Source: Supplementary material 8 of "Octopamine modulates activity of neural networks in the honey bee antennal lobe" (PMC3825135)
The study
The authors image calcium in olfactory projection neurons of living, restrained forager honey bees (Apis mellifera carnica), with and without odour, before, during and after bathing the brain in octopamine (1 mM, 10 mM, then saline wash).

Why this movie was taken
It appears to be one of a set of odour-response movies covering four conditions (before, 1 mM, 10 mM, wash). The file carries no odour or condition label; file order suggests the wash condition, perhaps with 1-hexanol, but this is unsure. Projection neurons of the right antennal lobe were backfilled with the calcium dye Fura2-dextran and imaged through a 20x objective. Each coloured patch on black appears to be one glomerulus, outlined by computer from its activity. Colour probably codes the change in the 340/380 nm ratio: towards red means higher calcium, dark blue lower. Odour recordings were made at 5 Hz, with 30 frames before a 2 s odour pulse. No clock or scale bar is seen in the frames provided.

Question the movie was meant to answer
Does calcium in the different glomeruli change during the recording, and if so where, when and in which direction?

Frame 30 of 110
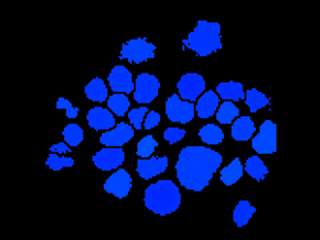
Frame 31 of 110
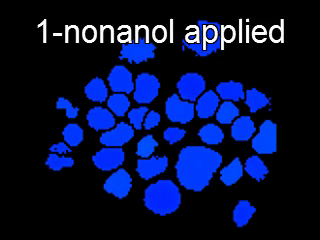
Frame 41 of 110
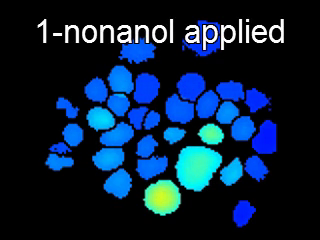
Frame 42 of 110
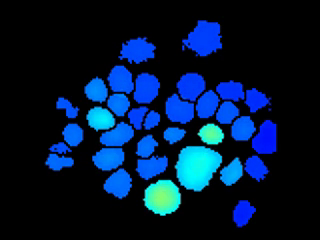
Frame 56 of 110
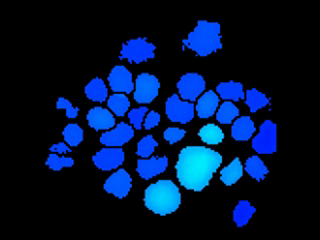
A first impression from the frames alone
Projection neurons of one isolated glomerulus respond mainly after 1-nonanol ends. Seen: this glomerulus is nearly at rest in the first label-free frame (42), is higher by 44, is clearly raised at 47-50 and is sinking by 56, while most of the map falls. It has no strong neighbour, so scattered light is a poor explanation, and frame 42 is unobscured and still low, so the label is not the cause. Known: offset responses occur in other bee projection-neuron recordings. Inference: release from odour-driven inhibition, or delayed input through the local network, could make this glomerulus signal odour end. It is one trial, and the label partly covers the glomerulus during the pulse.

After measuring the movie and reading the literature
A bee brain glomerulus rises at odour's end
In one bee, one small unit of the smell centre raises its calcium just after 1-nonanol stops in all four nonanol recordings, most likely because odour-driven suppression ends, which is a known kind of response that the source paper itself mentions.

What cannot be tested here comes first. Every pulse lasted 2 s, no inhibition was blocked and raw 340/380 signals are not available. Offset locking and mechanism are therefore inferred.

The rise itself is real. In pixels the label never touches, this region's calcium is at baseline in frames 39-41, climbs from about frame 43, peaks at 47 and is back by about frame 60. The step is 0.115, against at most 0.027 elsewhere in its recording, and is the largest of 33 regions. Using only frames after the label has gone gives the same answer (0.129 against 0.055). The first reader missed one thing under the label: a smaller response at odour onset (frames 32-37), which falls to baseline while odour continues.

The same map was recorded under nonanol in four conditions, and the step is present in 4 of 4 movies. It is absent in 2 of 2 wash movies with other odours, which excite the region instead. In 3 of 4 nonanol movies the region sinks below baseline during the pulse and recovers at its end, as do most other suppressed regions (15 of 18 region-movies). End of odour-driven suppression is thus the best account, at about 70%.

Three results speak against a stronger claim. First, a clear above-baseline off-response is seen in only 1 of 4 nonanol movies, the wash (8.2 SD; the others 0.2, 2.0 and 1.1 SD). Second, in that movie neither this region nor any other of the 33 goes below baseline, so suppression there is inferred from the fall of the on-transient; adaptation plus a late input would look alike. Third, the step is partly shared: 12 and 13 of 33 regions step up in the pre and 1 mM movies, and removing the mean of weak regions leaves 0.073 in pre and nothing in 1 mM. It stays at 0.137 in 10 mM and 0.140 in wash.

The kind of event is known. The source paper's Fig. 3 caption reports off-responses in glomeruli with weak on-responses, its Supplemental Fig. S1a shows nonanol-suppressed rows that recover after the pulse, and its Fig. 5 shows negative responses turning positive, in saline controls too by the wash block. A larger later study classes inhibitory-then-excitatory profiles among bee projection neurons. What remains is one region in one bee, followed across four conditions: a modest example, and no evidence that octopamine or its removal created the off-response.

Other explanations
(1) Delayed excitation at a fixed lag from onset, or on-response adaptation plus a late second input (about 15%): cannot be separated with one pulse length; strongest for the wash movie, where no dip below baseline is seen. Against: in 3 of 4 nonanol movies the rise ends a suppression that starts by frames 34-36 and lasts to the end of the pulse. 
(2) Field-wide signal at offset (movement, light, scatter, or shared network rebound), about 8%: fits the 1 mM movie, where the common step (0.135) equals this glomerulus's step, and part of pre (0.116 of 0.188). Against: in wash the common step is -0.025 and in 10 mM 0.047. 
(3) Air-valve or mechanical offset signal (about 3%): 0 of 2 other odours show it, but no odourless-air movie exists. 
(4) Spontaneous fluctuation (about 2%): above the null maximum in 4 of 4 nonanol movies; the 1 mM null has only about 20 windows because that movie drifts late. 
(5) Label or compression artefact (<2%): the label-free test is positive in 4 of 4 and negative in 2 of 2 movies with a label in the same place. 
Separate caveat: the region may not be a true glomerulus; regions come from ICA and this one lies at the map margin.

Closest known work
Nearest: PMC3825135 (source, opened): off-responses in glomeruli with weak on-responses, same preparation; stated for 2-heptanone and not followed glomerulus by glomerulus. PMC11377060 (opened, passages only): bee projection neurons, 546 response profiles, including inhibitory-then-excitatory (group 3), and odour-specific post-odour activity; larger sample, faster imaging, no octopamine. What is left as new: one marginal region followed through four conditions with nonanol, in one bee. PMC10102049 (opening of abstract only): cockroach ON and OFF neurons. PMC8154950 and PMC5774781 (searched for offset terms, no match); PMC3824823 (searched, nothing relevant).

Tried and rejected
Region mean: no offset step in the wash movie (-0.022), because label fringes inflate the pulse period; replaced by label-free medians and checked with post-label frames only. Threshold count of 'rebounders': picked up noisy regions and is not used. Rank by step: this region is first in absolute step only in wash; in pre it is outside the top six (0.188 against 0.978 for the largest), in 1 mM also outside, in 10 mM fifth. Subtraction of weak-region mean: removes the 1 mM step and more than half of pre. No octopamine dose effect is claimed.

